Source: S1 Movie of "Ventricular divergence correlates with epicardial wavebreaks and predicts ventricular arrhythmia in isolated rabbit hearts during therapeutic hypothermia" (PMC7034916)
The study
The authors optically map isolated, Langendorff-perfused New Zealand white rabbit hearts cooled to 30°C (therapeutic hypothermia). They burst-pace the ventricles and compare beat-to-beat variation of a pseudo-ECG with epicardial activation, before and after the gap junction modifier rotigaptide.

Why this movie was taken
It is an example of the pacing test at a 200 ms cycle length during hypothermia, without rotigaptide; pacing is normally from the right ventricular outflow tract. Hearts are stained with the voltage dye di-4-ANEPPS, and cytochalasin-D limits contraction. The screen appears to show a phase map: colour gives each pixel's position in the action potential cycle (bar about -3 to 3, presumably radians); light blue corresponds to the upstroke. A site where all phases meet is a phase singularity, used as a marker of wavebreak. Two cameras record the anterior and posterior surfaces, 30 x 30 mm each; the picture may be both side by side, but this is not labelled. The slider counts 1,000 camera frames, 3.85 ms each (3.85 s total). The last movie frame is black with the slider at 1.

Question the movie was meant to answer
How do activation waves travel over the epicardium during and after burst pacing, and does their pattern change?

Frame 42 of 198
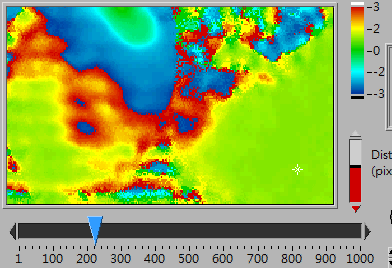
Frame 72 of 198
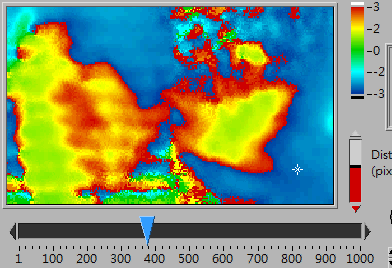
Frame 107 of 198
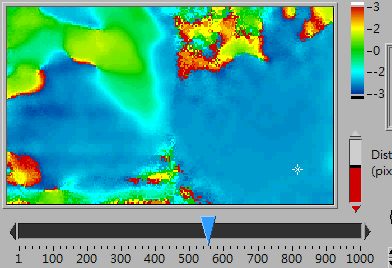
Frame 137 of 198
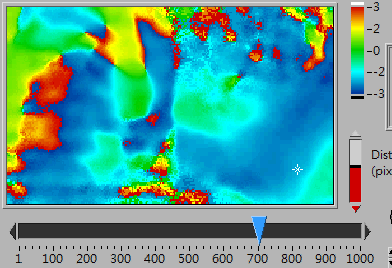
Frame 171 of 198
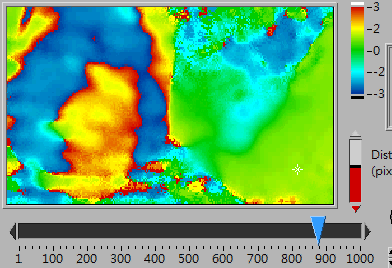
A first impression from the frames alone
The presumed atrium may keep its own slow beat of about 1.6 s while the ventricles are in reentry. Seen: this region fires as one smooth unit at about 0.36-0.39 s (frame 17), 2.0 s (frame 101) and 3.6 s (frame 184), so the two intervals are nearly equal at about 1.6 s. Around frame 106 it is still repolarizing as one block, with a sharp lower edge, while the far ventricular wall is at rest, so the signal is not just scattered ventricular light. Between these beats its phases are mixed, and this mottling appears only once the ventricles beat fast. Inference: a slow sinus or other atrial rhythm continues, and fast ventricular waves do not conduct back 1:1 through the AV node. The mottling would then be weak ventricular crosstalk over resting atrium. Counting it as wavebreak would inflate singularity counts. The earlier notes recorded the smooth beats but not their regular spacing. Weakness: only three beats, and an atrial beat midway could be hidden in the mottling.

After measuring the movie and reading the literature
Atria keep slow beat while ventricles race
In one cooled rabbit heart, tissue that is probably atrium fired as a block only three times, about 1.6 seconds apart, while the ventricles were being paced fast and broke into re-entry; a separate slow atrial rhythm is the likeliest reason, but occasional backward conduction from the ventricles is not excluded.

What cannot be tested comes first: there is no raw fluorescence, no atrial electrogram and no second movie. The claim rests on three beats in one heart.

The beats themselves are real. The upper part of the posterior picture fires as a block at slider 94, 519 and 934, giving intervals of 1.64 and 1.60 s. Local phase roughness drops to about 0.001 during beats 2 and 3, and in none of 145 other fast-rhythm frames. All three beats run from upper right with rank correlations of 0.78-0.84, while none of 153 other frames reaches 0.74. Beat 1 fires to a sharp border with no sampled ventricle active for about 80 ms. The authors label the rest of this panel LVP and RVP and crop most of the region from Fig 7, which is this recording. I infer posterior atrium.

The likeliest cause is a slow spontaneous rhythm. The paper gives spontaneous cycle lengths of 1153 and 1182 ms with wide spread, one interval in the same heart reads about 1.36 s, and pacing trains began in sinus rhythm. About 13 of 15 adjoining-ventricle upstrokes had no atrial beat after them, so conduction back was not 1:1.

Several measurements went against the reading. Beats 2 and 3 follow ventricular upstrokes by almost equal lags, with a chance of 0.10-0.15, and are eight pacing cycles apart. Occasional retrograde capture therefore stays open at about 18%. The test for hidden beats misses injected beats of background strength (0 of 128) and catches all only at four times background, so a weak intermediate beat is not excluded.

The mottling is only partly explained. It locks to adjoining ventricle above chance (0.51 against 0.35 paced; 0.34 against 0.25 later). Yet it begins at frames 19-20, during atrial recovery and before adjoining ventricle fires, and locking does not fall with distance from the border. Noise over quiet atrium plus some ventricular signal fits better than scattered light alone.

Inflated counts are not supported for the published figure. The crop removes about 84% of the region; three of four posterior marks in Fig 7A are outside it and one lies on its edge. Group wavebreak counts are far below what the removed area would give.

An atrial sinus rhythm under ventricular tachycardia has been mapped optically in rabbit hearts (PMC13327769). This is an ordinary, unreported example, at 30°C, useful as a reminder to mask atrium.

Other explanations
1. Occasional retrograde capture from the ventricles (beats 2 and 3). For: equal lags after ventricular upstrokes (chance 0.10-0.15), spacing of 8 pacing cycles. Against: beat 1 precedes all sampled ventricular activity and beats 2 and 3 repeat its direction; 0 of 153 other frames match it; 13 of 15 upstrokes were not followed. About 18%.
2. Faster atrial rhythm (0.8 s) with hidden beats. For: injected beats at background strength are missed, 0 of 128. Against: real beats 2 and 3 are clear amid the same mottling; at 141-143 roughness is 0.16-0.17. About 7%.
3. Ventricular base rather than atrium. Against: fires with 0% of sampled ventricle active for about 80 ms, to a sharp edge; authors crop it. About 2%.
4. Mottling is atrial fibrillation or true atrial wavebreak. Against: interrupted at once by beats 2 and 3 and also seen as single-beat recovery at frames 19-20. For: locking to ventricle is modest later. About 5%.
5. Mottling is purely ventricular crosstalk. For: locking above null in both phases. Against: begins before adjoining ventricle fires, and no decline with distance. About 25% as sole cause.
6. Display or splice artefact. Against: slider steady to frame 195. Under 2%.

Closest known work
Nearest: PMC13327769 (opened, passages). Optical and electrical mapping of Langendorff rabbit hearts; during ventricular tachycardia the right atrium shows its own slow sinus rhythm (about 556 ms) with premature beats. Same: optically seen atrial rhythm distinct from a ventricular arrhythmia. Differs: not cooled, has atrial electrograms. Left as new here: only the slow 1.6 s example at 30°C and the false-singularity field in an uncropped phase movie.
PMC9868250 (opened, passages): sheep with an assist device keep sinus atrial rhythm through 60 min of VF; no optical mapping or cooling.
PMC7584464 (opened, passages): rabbit hearts at 31 and 17°C, pacing rates based on intrinsic rates that fall with cooling; no atrial rhythm during VF in the passages read.
PMC8473906 (opened, passages): rotigaptide and hypothermia in failing rabbit hearts; nothing on atrial rhythm in the passages read.
PMC6135945 (not opened; abstract): signal contamination and rotational activity in human atrial phase maps.
PMC7034916: source, opened.

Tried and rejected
Global phase coherence as a beat detector: rejected, the whole field often turns green with the ventricle. Hidden-beat exclusion by roughness: weakened, since injected beats at background strength gave 0 of 128 detections. Distance test for scattered light: came out against it. Mean-phase locking by lag: broad, and higher at lag 6 (0.49) than lag 0 (0.39) in the re-entrant phase. Pixel cycle counts (5.8 and 6.4 in the region, 6.8 and 7.5 in adjoining ventricle) do not separate crosstalk from firing. My upstroke detector can miss or double upstrokes (e.g. 23 to 37 and 63.2 to 66.8 in the adjoining ring), so 13 of 15 is approximate. Searches for rabbit VF with atrial mapping gave few direct matches.

